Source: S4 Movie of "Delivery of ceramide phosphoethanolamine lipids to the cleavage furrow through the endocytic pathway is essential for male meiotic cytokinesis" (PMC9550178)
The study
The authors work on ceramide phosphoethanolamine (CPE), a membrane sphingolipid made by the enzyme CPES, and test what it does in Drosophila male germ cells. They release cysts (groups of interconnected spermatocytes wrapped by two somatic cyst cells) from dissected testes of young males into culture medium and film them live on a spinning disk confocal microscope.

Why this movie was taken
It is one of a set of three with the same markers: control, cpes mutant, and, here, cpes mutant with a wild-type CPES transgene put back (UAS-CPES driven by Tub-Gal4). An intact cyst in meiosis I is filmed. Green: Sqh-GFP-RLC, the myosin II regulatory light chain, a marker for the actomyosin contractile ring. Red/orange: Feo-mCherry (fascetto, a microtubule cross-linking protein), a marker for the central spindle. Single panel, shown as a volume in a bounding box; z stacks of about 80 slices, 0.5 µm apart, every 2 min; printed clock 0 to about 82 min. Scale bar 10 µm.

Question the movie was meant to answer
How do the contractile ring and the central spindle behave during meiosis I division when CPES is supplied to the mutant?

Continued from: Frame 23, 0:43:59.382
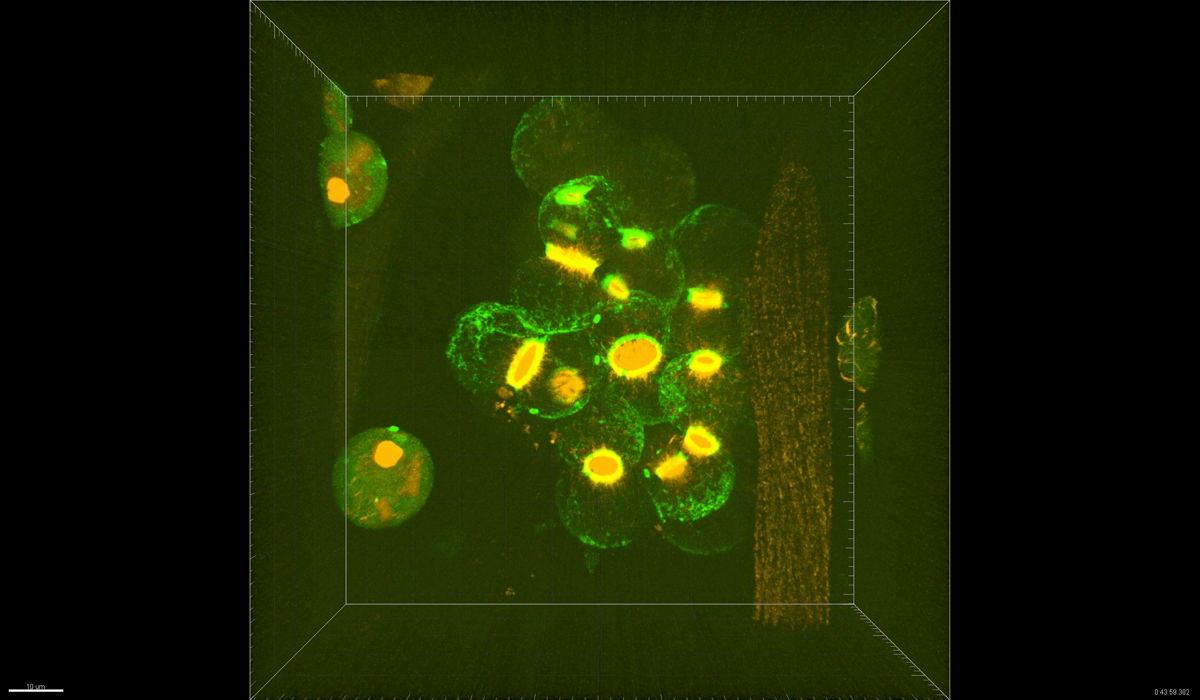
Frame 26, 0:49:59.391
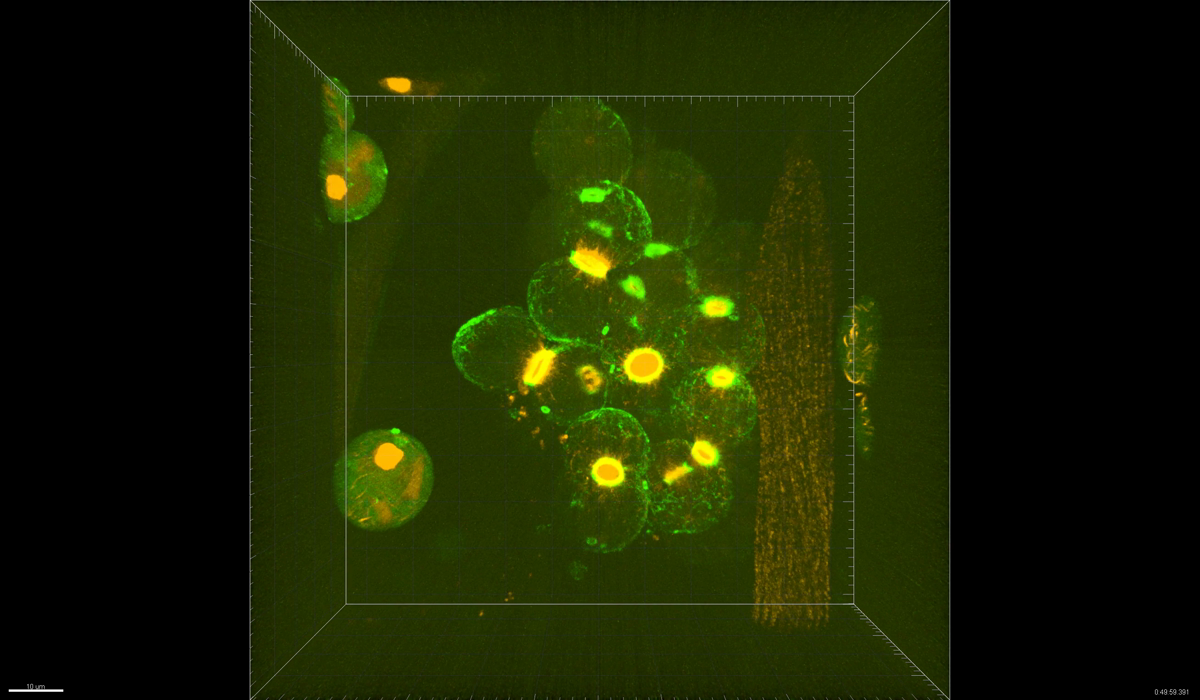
The earliest-dividing cells have now almost completely cleared Feo from their midzones, while compact myosin II remains. In both leaders and the smaller central ring, little Feo is left inside dense myosin bars or patches, and the right-hand rings show myosin broadening around a shrinking Feo core. Feo stays bright in the late cells at the same moment, so bleaching does not explain the loss. This strengthens the earlier reading that midzone loss precedes ring loss. Probably the central spindle microtubules disassemble, or Feo is released, while the ring stabilises as a new ring canal; the movie has no canal marker to confirm this.

The late group is still closing: the deeper ring narrows from about 10 to 7 µm and packs its Feo into a near-solid disc. The left cell and the cell between the leaders fall to about 8 µm, with Feo fibres still fanning outward. The bottom ring eases from about 7 to 6 µm.

Myosin crescents shift along the rims of the left cell and its neighbours from one time point to the next, so cortical contractility there is probably brief and local. No furrow visibly regresses, consistent with restored CPES sustaining ring–membrane coupling.

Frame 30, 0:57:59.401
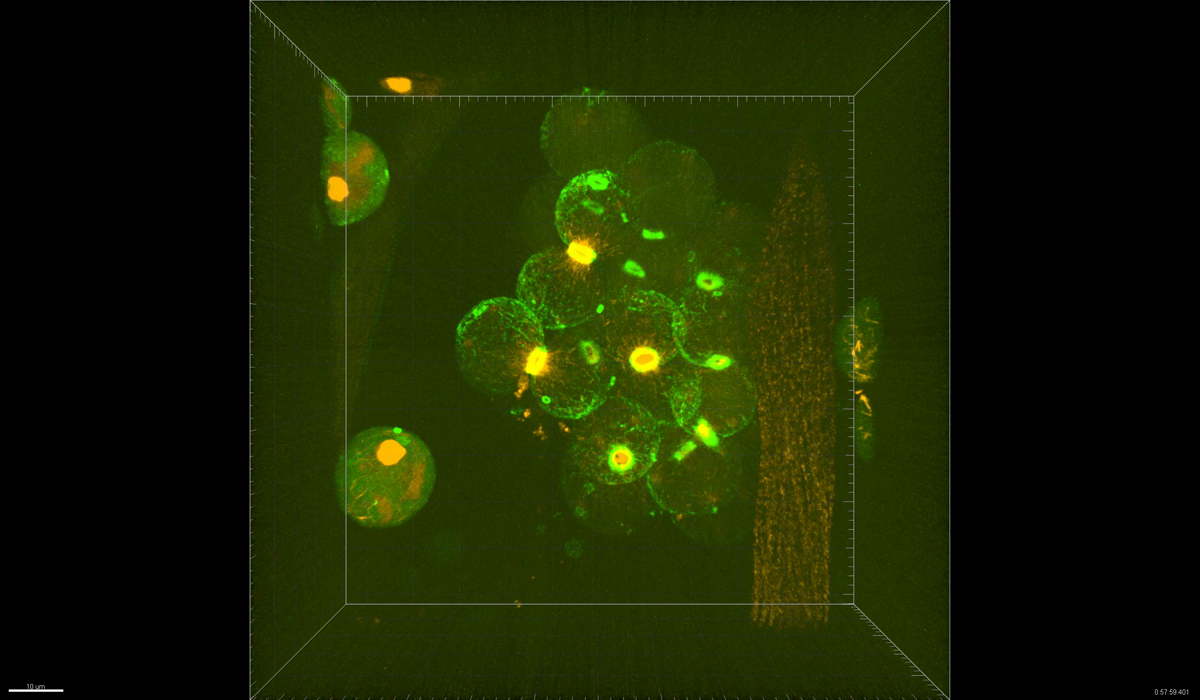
The earlier-dividing cells are settling into stable, open rings, which fits the incomplete cytokinesis that normally leaves ring canals between sister germ cells. The leaders' rings lose their diffuse myosin halo and sharpen into bars edge-on or hollow ovals face-on. Several right-hand rings follow as their Feo fades almost completely, and a band beside the lower right ring becomes mostly myosin. Feo still goes before myosin, and the emptied rings stay roughly 4 to 5 µm across. If Feo's loss means that the bundles have gone, a packed midzone is unlikely to be all that holds them open, contrary to one earlier suggestion. Active arrest is more likely, as in the female germ line, where a myosin phosphatase limits ring canal constriction (PMC3723691).

The bottom ring is now at this transition: its Feo core shrinks from a filled disc to a small spot inside a broad myosin halo. The left cell, the deeper cell and the cell between the leaders enter the slow phase, closing from about 7–8 to 5.5–6 µm over 8 minutes. They keep dense midzone Feo, with fibres fanning into both daughters. No furrow visibly regresses.

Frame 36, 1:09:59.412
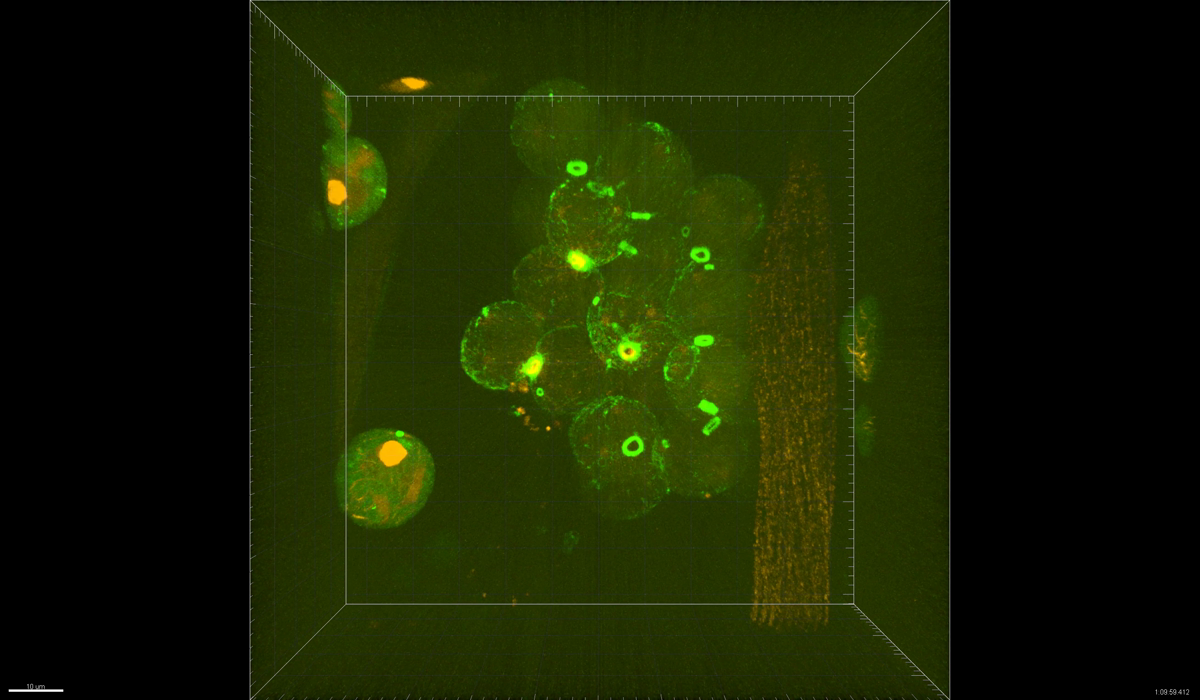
The late-dividing cells are now leaving constriction and dismantling their midzones, while the earlier cells keep stable open rings. The bottom cell shows the whole transition: its Feo spot vanishes over about 8–10 minutes, and the broad myosin halo condenses into a sharp, hollow ring about 4 µm across. The halo is therefore a passing stage, probably as loosely attached myosin leaves or consolidates while the ring matures into a canal. The lower right ring likewise loses its ragged fringe and becomes a clean bar.

By 70 minutes, the deeper cell has a small Feo core inside a myosin halo, the state the bottom cell passed through at about 61–62 minutes. Its ring also began 8–10 minutes later, so the stagger is roughly preserved, suggesting that each cell runs its own clock from anaphase. In the left cell and the cell between the leaders, Feo shrinks as myosin spreads around it and the fanning fibres fade. In some daughters of the late cells, such as the left cell's outer one, faint Feo also marks two small foci about 9 µm apart, probably separated centrosomes preparing for meiosis II.

Emptied rings neither close nor reopen, and no furrow visibly regresses, consistent with restored CPES supporting complete ingression.

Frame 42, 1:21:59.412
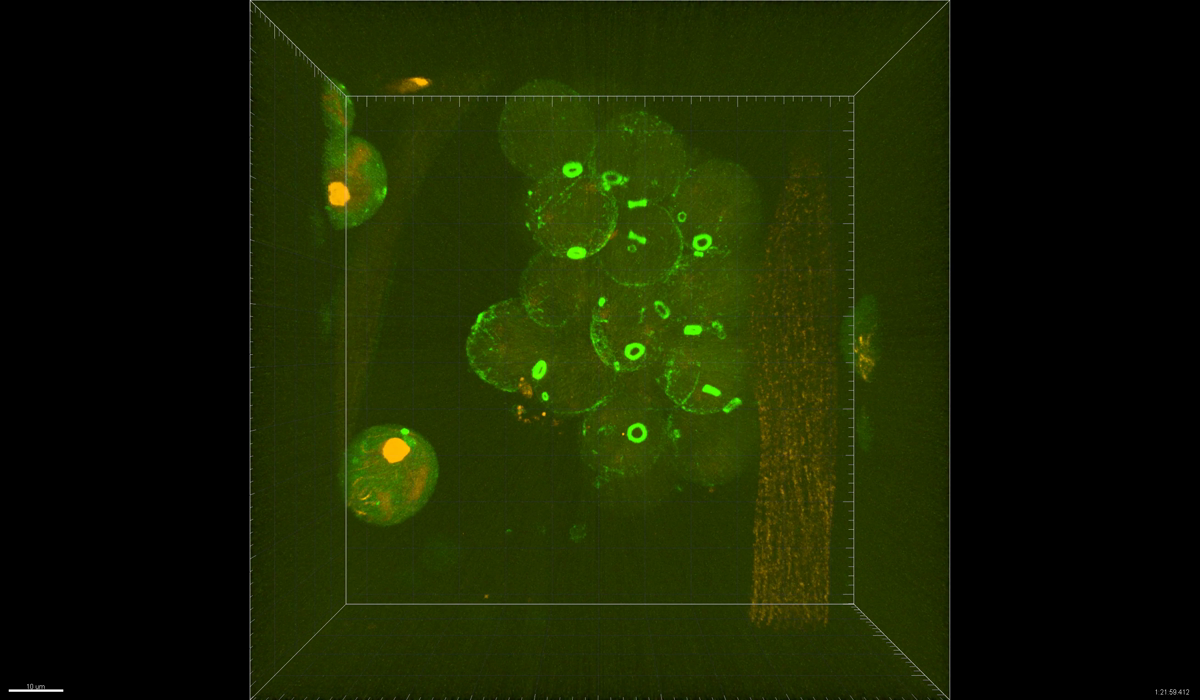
The last three visible cells finish meiosis I cytokinesis, clearing Feo from their midzones and keeping open myosin II rings. The deeper cell loses its Feo core by about 76 minutes, while the left cell and the cell between the leaders follow by about 78. In each, the myosin halo then sharpens into a clean oval or ring, about 4 µm across. The deeper cell's Feo took about 12 minutes to go from the bottom cell's 58-minute state to nothing, against 8–10 minutes there. The stagger set at ring assembly therefore persists to the end within a few minutes, in line with the "own clock" idea.

Every ring that can be followed now stays open without Feo, including those completed more than 20 minutes ago, supporting arrest as new ring canals. Paired Feo foci persist in the deeper cell's and left cell's daughters, about 9–10 µm apart in the deeper one, as expected of centrosomes taking up positions for the next spindle, though no centrosome marker confirms it. Myosin crescents appear and fade at different cortical sites within minutes, probably transient contractility in rounded daughters rather than new furrowing; no meiosis II midzones are visible.

No furrow visibly regresses. With CPES supplied, rings and central spindles completed the division in all the cells followed; attributing this to CPES needs the matching mutant and control movies.

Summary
Sister spermatocytes of one cyst, in a cpes mutant resupplied with CPES, divide by meiosis I. At 0 min myosin II forms a cortical mesh. Three cells still hold Feo in rounded clouds, probably nuclei, while the two leading cells already have Feo fibres. By about 10 min Feo bundles the leaders' midzone microtubules, and by 12–14 min their myosin forms equatorial rings. Other cells follow in a stagger; the three that began with Feo clouds build their rings last, at about 34–36 min. Each ring closes around its Feo bundles, which pack from separate fibres into a solid disc. The leaders' rings shrink from about 15 to 10 µm between 16 and 22 min, then slow to about 6–7 µm by 36 min. Feo then fades from the midzone, by about 50 min in the leaders and 78 min in the last cells, while myosin passes through a broad halo and sharpens into an open ring about 4 µm across. These rings persist to 82 min, probably as new ring canals between the daughters, some of which show paired Feo foci.

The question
With CPES supplied, contractile ring and central spindle behave as a coupled pair. Rings assemble around the Feo band (22 min), stay in register as they constrict (22, 36 and 50 min), and remain as open rings after Feo clears (82 min). No ring visibly detaches, stalls at a large diameter or reopens, and no furrow visibly regresses. The companion movies give this meaning. In the control cyst, rings follow the same path, halo included, to open rings of about 4 µm. In the mutant cyst, rings also form around Feo bands, but those that can be measured stop at 10 µm or more, lose their Feo while still wide, then widen again or break into strands. The rescue therefore matches the control, which supports CPES as the cause. It rests on one cyst per genotype with some cells hidden, and no membrane marker here tests ring–membrane attachment directly.

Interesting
1. Interconnected sisters divide out of step: ring assembly spans more than 20 min (12–36 min), although sisters in a cyst are usually described as dividing in synchrony (PMC8870657). Feo bundling starts across the control cyst within about 10 min, but is spread as widely in the mutant as here. The late cells still had Feo clouds at 0 min, so the stagger predates anaphase. Its cause is a guess: genetic background, culture, or limited exchange through ring canals. Test with a cyclin B reporter, photoactivated GFP transfer between sisters, and many cysts of each genotype.

2. Midzone Feo disappears before ring myosin, and emptied rings stay open, in the control too. In the mutant Feo also goes, but from rings still wide, which then widen. Feo loss therefore seems timed from anaphase rather than triggered by closure, and holding a narrow ring open probably needs active stabilisation. The halo may mark ring-to-canal remodelling. The order is well supported, the mechanism is not. Test with tubulin, anillin, septin and canal markers, and by severing the midzone with a laser late in closure.

3. Small myosin rings, about 2 µm and probably old ring canals (1–2 µm in this germ line, PMC8870657), persist without visibly constricting while new furrows close to about 4 µm. Canals may be shielded from the signal that drives furrowing; in the female germ line a myosin phosphatase limits ring canal constriction (PMC3723691). Confidence is moderate, because their identity is unconfirmed. Test with a canal marker and a Rho1 activity sensor, comparing myosin turnover by FRAP in small and new rings.

